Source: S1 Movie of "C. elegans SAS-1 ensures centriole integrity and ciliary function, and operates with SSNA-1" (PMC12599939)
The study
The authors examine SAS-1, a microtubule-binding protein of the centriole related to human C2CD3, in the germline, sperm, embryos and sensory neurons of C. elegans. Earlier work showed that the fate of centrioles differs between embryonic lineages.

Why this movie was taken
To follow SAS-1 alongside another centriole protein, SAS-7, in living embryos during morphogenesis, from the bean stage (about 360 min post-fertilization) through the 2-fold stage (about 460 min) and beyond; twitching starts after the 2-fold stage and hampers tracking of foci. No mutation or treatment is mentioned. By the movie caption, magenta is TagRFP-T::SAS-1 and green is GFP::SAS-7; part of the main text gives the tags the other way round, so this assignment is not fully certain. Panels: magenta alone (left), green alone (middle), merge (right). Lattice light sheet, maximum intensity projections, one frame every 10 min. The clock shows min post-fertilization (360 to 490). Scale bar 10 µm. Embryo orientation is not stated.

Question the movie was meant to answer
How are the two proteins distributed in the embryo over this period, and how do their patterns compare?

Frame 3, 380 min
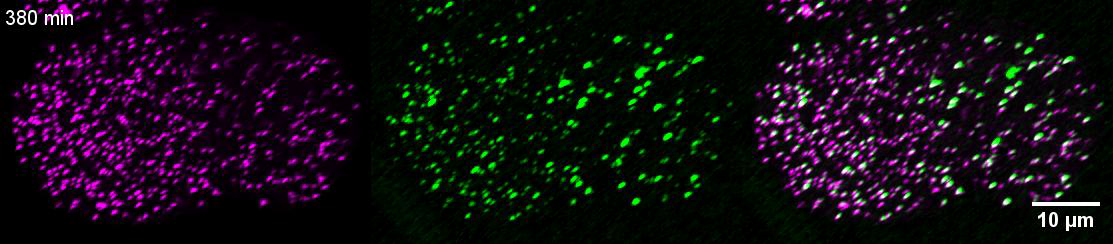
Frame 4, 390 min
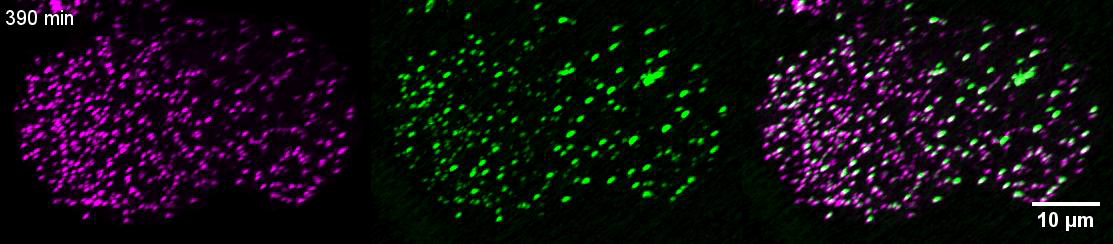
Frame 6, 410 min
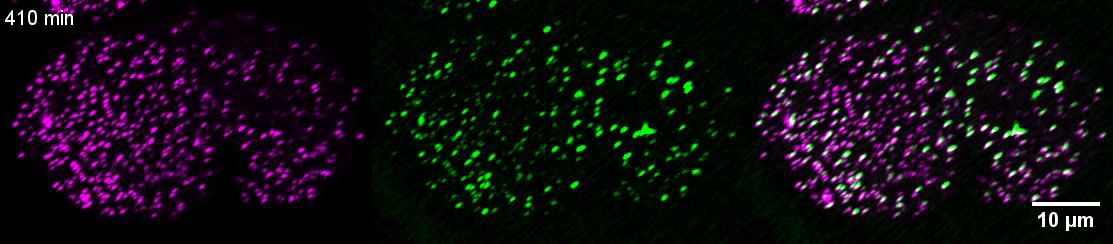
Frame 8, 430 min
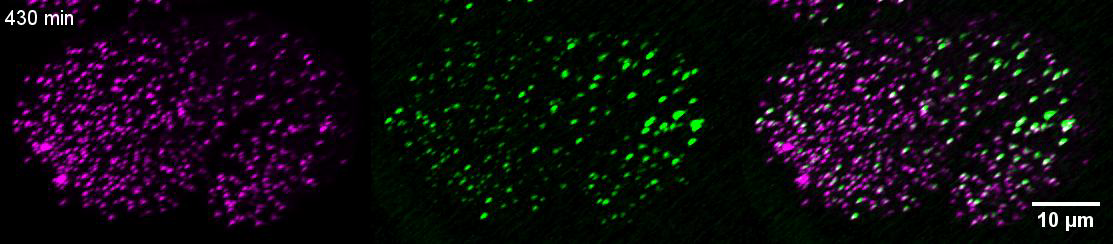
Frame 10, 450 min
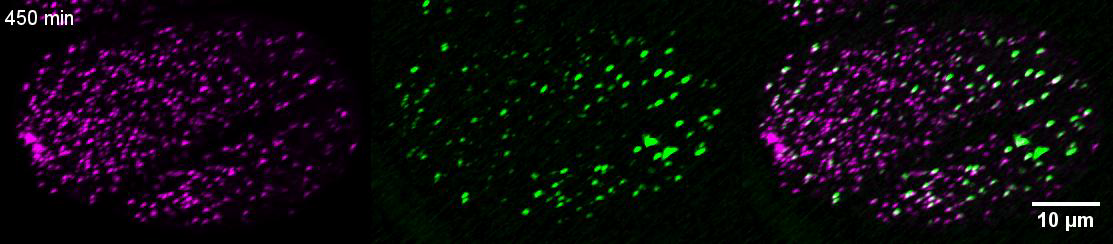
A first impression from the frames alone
Two SAS-1 clumps converge on the nose at a nearly constant pace, each moving in turn. Seen: the two clumps are first clear at 400 min and close steadily. Rough estimates from the close-ups are 16, 13, 9, 5 and 2 µm at 400, 410, 420, 430 and 440 min, or about 3 µm per 10 min, with a stop at 440-450. The anterior clump makes most of its shift by about 420-430 min, and the ventral one moves mainly after 420. Neighbouring SAS-1 foci show no equally obvious convergence. Known from other work cited in the notes: amphid dendrite tips form a rosette at comma stage and are carried to the nose by the epidermis (PMC6400498). Inference: this may be paired sensory-organ transport read out through a centriole protein. Alternatively, a steady head roll could bring left and right groups into line in projection, and the renewed gap of about 7 µm at 470 min shows that posture matters. The staggered movement could reflect either asymmetric towing or the geometry of a roll.

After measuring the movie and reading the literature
Paired future sense organs travel to the nose
In one worm embryo, two bright clusters of a centriole protein in the head draw together at the nose within about 40 minutes; they are most likely the tips of the left and right amphid sense organs, and their apparent turn-taking may come only from the viewing angle.

What cannot be settled comes first. There is one filmed embryo, no amphid marker and no z, and the attempt to track neighbouring foci as a rotation control was at chance. The claim that neighbours do not converge is therefore untested.

As this embryo passes from comma stage towards 2-fold, two SAS-1 clumps stand out in the head, one near the anterior rim and one on the ventral edge. They are the two strongest blobs in 5 of 5 frames from 410 to 450 min, whether or not SAS-7 enters the score. At 400 min the anterior one is only third, so that point is soft. Their separation falls from 15.3 to 12.1, 8.7, 5.1 and 2.1 µm, about 3.3 µm per 10 min, stalls, merges into one blob at 460 and is 7 µm at 470. Steps are staggered: 4.2, 2.5, 1.1, 0.9 µm for the anterior clump and 0.3, 1.5, 2.9, 3.6 µm for the ventral one. The reader's numbers hold.

Their SAS-7/SAS-1 ratio is below the median of other head blobs in 13 of 14 clump-frames, but SAS-7 itself is low in only 7 of 14, and the anterior clump at 410 is SAS-7-bright. In L1 larvae the paper shows strong bilateral SAS-1-only foci and assigns them to sensory cilia; S4 Fig shows bilateral clusters but also a more anterior group. Amphid tips are known to be carried to the nose in 60-90 min, on both sides, with the epidermal edge. Amphid identity is therefore the best inference, not a demonstration.

The turn-taking is weak evidence of anything new. The midpoint advances 4-5 µm anteriorly, which a pure roll cannot give. With a head axis tilted 30° ventrally the clumps stay level from 410 to 440 (rms 0.4 µm) and close smoothly around a midpoint that swings a few µm. Against this, the angle was chosen after looking, fits worse at other angles (1.1-3.7 µm) and fails at 400. A constant-rate roll fits poorly (1.3-1.5 µm), but roll with bending remains possible.

The paper does not describe the movement in the passages read. Fig 3A, by eye another embryo, prints the two states, about 14 µm apart at comma and 4 µm at 2-fold.

Verdict: a confirmed 2D observation in one embryo, most likely known paired sensory-organ transport made visible by SAS-1. What is new is the marker and a projected closing rate. Tracking in the unprojected stacks with an amphid marker would settle it.

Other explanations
1. Rigid roll with little real convergence, about 12%. For: one clump slows as the other speeds up, stall at 440-450, reopening at 470. Against: a constant-rate roll fits lateral positions badly (rms 1.3-1.5 µm, radius driven to its 13 µm bound), and a roll alone cannot give the midpoint's 4-5 µm advance. A variable roll with bending is not excluded in 2D.

2. Truly asymmetric towing, one organ first, about 6%. For: raw steps, late difference robust. Against: the stagger reduces to a few-µm shared shift under one axis choice; published placement is symmetric.

3. Other head sensilla or piles of projected foci, about 6%. For: anterior clump weak and SAS-7-bright early; anterior SAS-1 group in L1. Against: top two in 5 of 5 frames and same layout in Fig 3A.

4. Display artefact, bleaching or splicing, about 1%: overall dimming cannot move the clumps.

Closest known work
Nearest: PMC7900421 (opened). Both amphid pores and dendrite tips are towed with the epidermal edge to the mouth, in ventral, lateral and head-on views, with laser ablation. Same: paired travel to the nose, lima bean to 1.5-fold. Differs: PAR-6 and neuronal markers; symmetric placement reported.

PMC6400498 (opened): comma-stage amphid rosette, tips carried to the nose in 60-90 min, displacement in five embryos. Differs in markers; no left-right gap in the passages read.

PMC5461022 (opened): amphid SAS-6 and SAS-4 decline from comma to 2-fold, HYLS-1 stays. Supports changing basal bodies; staged embryos, SAS-1 not tracked in the passages read.

PMC5392363 (opened): EM of amphid basal bodies near the surface at comma. Static.

PMC12599939 (source, opened): L1 SAS-1-only bilateral foci.

PMC12141670 and PMC5530580: search hits only, not opened.

Left as new: seeing the known paired transport through SAS-1 in one embryo, with a 2D closing rate.

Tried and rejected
Block matching of surrounding foci to subtract head rotation: at chance, uninformative. Embryo outline as a roll cue: no usable trend. Constant-rate rigid roll at three axis angles: rms 1.3-1.5 µm, radius at its bound. Reading the clumps as SAS-7-free: rejected, only the ratio is low. Fig 3A as stills from this movie: rejected by eye, different SAS-7 pattern and neighbours; not tested numerically because the figure files are not on disk. Checks failed on an import.

